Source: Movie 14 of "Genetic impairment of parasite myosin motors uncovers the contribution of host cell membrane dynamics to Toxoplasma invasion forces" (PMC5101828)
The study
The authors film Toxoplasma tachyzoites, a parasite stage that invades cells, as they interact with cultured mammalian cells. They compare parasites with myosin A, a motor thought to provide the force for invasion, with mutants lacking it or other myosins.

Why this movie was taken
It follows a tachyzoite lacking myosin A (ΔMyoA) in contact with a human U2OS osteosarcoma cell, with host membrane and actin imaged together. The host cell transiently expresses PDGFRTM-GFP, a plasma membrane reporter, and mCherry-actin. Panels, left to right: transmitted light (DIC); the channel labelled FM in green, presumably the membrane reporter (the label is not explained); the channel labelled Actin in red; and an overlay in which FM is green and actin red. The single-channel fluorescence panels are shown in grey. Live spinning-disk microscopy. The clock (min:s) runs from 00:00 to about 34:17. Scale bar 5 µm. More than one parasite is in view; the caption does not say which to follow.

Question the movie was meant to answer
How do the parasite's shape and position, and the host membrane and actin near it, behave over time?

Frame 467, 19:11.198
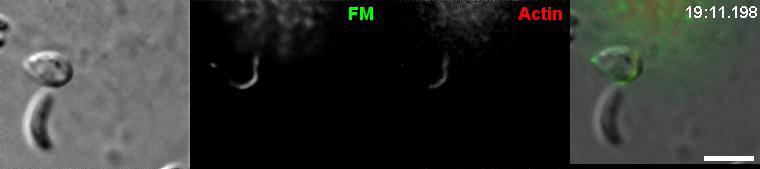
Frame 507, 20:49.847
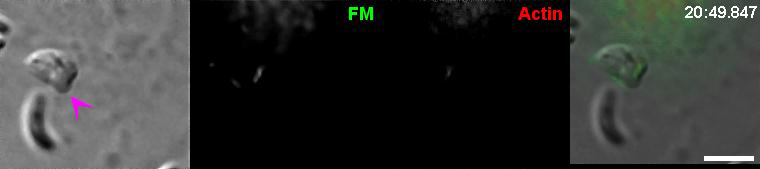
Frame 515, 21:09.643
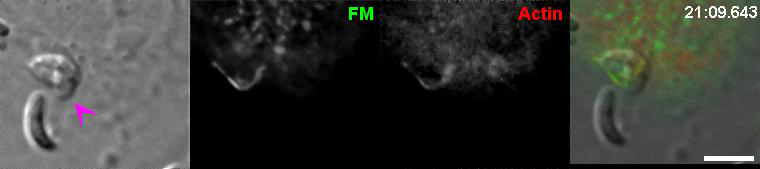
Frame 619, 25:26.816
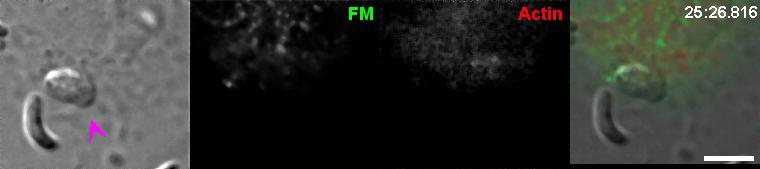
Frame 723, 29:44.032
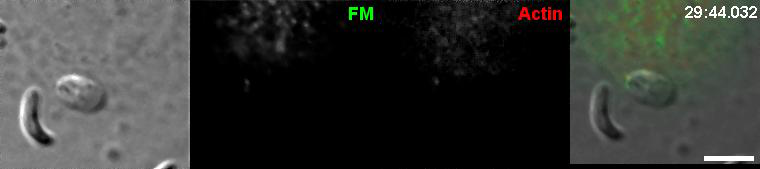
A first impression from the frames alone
Smooth reporter-negative lobe grows from the cupped pole, with the host cup lying along the crease between lobe and body. Seen: from about 20:35 the smooth outline at the cupped end breaks into a blunt bulge, marked by the authors' arrowhead. By 21:29-22:28 it is a smooth lobe set off from the granular body by a crease, and the curved host membrane and actin fold lies close to that crease. The lobe shows no membrane reporter; body and lobe later merge into a smooth oval. Established: a stiff cortical cytoskeleton normally holds the tachyzoite's crescent. Inference: the parasite surface probably detaches from a failing cortex and blebs out where the host fold ends, so the fold may set the neck of the bleb. Alternatives are body spilling over a low rim, or a host vacuole that excludes the reporter. A host-made constriction that the parasite herniates through, without advancing, would be a different fate from either entry or release.

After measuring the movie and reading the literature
Trapped parasite blebs past host membrane fold
In one filmed event, a motor-deficient Toxoplasma held in a host membrane fold pushed out a smooth bleb just beyond the fold; the authors already report this bleb, and the movie cannot show whether the fold squeezes its neck.

Three tests needed for the first reader's mechanism cannot be run on this movie: depth information to place the fold around the lobe, markers of the parasite membrane and cortex, and a junction marker. A fourth, whether the fold gives way before the bleb, was run and did not show a clear early opening.

What is seen, in this one event, is firm. A Toxoplasma tachyzoite lacking myosin A is held in a bright fold of host membrane and actin. From about 20:35 the edge of its cupped pole bulges out. Along a line through the lobe the edge stays at 3.2-3.4 µm until frame 501 and reaches about 5.4 µm by frames 543-555, while the fold stays at 3.1-3.4 µm. Fold and edge coincide beforehand, so the outline crosses the fold and leaves it along the crease. The lobe has no detectable membrane or actin signal, although the display is clipped to black. Later outward shifts carry the whole body as the fold fades, which looks like release.

A constricting neck is not shown. The imaging plane steps at frame 509. The bulge starts earlier, so it is real, but the continuous fold beside it is seen only after the step. Just before, fold signal at the bulge site drops selectively, from 0.91 of the left arm at frame 495 to 0.29 at frame 501 and 0.10 at frame 505; the outline jumps at frame 503. This fits a bulge passing over or through a low stretch of fold, but equally a bulge pushing the fold out of plane. Against a fold-opening cause, the preceding fade is shared by the left arm, and that arm faded earlier, at frame 437, with no bleb there.

Similar smooth blebs occur in two of five other movies opened. In Movie 17, the only one of those showing bleb and host membrane together, the bleb lies away from the host-membrane spot. A fold at the neck is therefore not required. Movie 2, a successful entry, shows no such lobe.

The source paper already reports the event. Its caption says compressive forces induce a large membrane bleb before lysis; Fig. 6d marks this bleb and a vacuole; the text counts 105 of 196 failures with blebbing. Figure S1 concerns drug assays only. What is left is a measured position of the fold in one event, visible in Fig. 6d though not discussed in the passages read. Pressure, cortical failure and fold-set constriction remain untested here.

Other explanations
1) Fold forms a constricting neck and the parasite herniates through it (about 25%). For: fold along the crease at f515-571 in 1 of 1 event; authors argue for compression; fold continuous after f509. Against: visible as an open arc, not a ring; missing at the bulge site just before f509; dims while the lobe is largest; 0 of 1 in Movie 17. Not excluded.
2) Body with intact pellicle sliding over a low rim (about 10%). For: later shifts are whole-body displacement as the fold fades. Against: at f501-555 body and bright vacuole stay put while only a smooth lobe advances. Needs an inner membrane complex marker.
3) Host vacuole or host bleb excluding the reporter (about 5%). For: clipping could hide faint membrane. Against: no rim; lobe merges into the parasite oval. The same reporter does show a bright rim in Movie 2, under different display settings.
4) Focus artefact as the source of the lobe (under 5%). For: plane step at f509. Against: outline moves at f501-503 and grows on both sides of the step. Focus remains a serious rival for the gap in the fold, though not for the lobe.

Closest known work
Nearest: PMC5101828 (opened, source): same event, same bleb, same compressive-force explanation. Left as new: only the measured position of the fold along the crease in 1 event, which Fig. 6d already displays. PMC4316648 (opened, passages on bleb, constriction, abort): junction anchorage and aborted invasion; blebs there are of the host cell. PMC6893294 (opened, passages on constriction and deformation): body and nucleus deform at the junction; no parasite bleb in passages returned. PMC4134349 (opened, passages on bleb and detach): inner membrane complex during division; no bleb found. PMC5242020 and PMC7340009: search abstracts only, not opened.

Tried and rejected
Claim in my first draft that the fold opened 25-40 s before the bulge: withdrawn, since the left arm faded alike until about f495 and the selective loss is nearly simultaneous with the bulge. Area segmentation for swelling: merged with the neighbour and DIC clutter. Angular cup profile: centre badly chosen, replaced by column-wise ridge profiles. Half-maximum contours broke a continuous fold after f509; lower thresholds restored it. Literature searches gave nothing closer than the source.

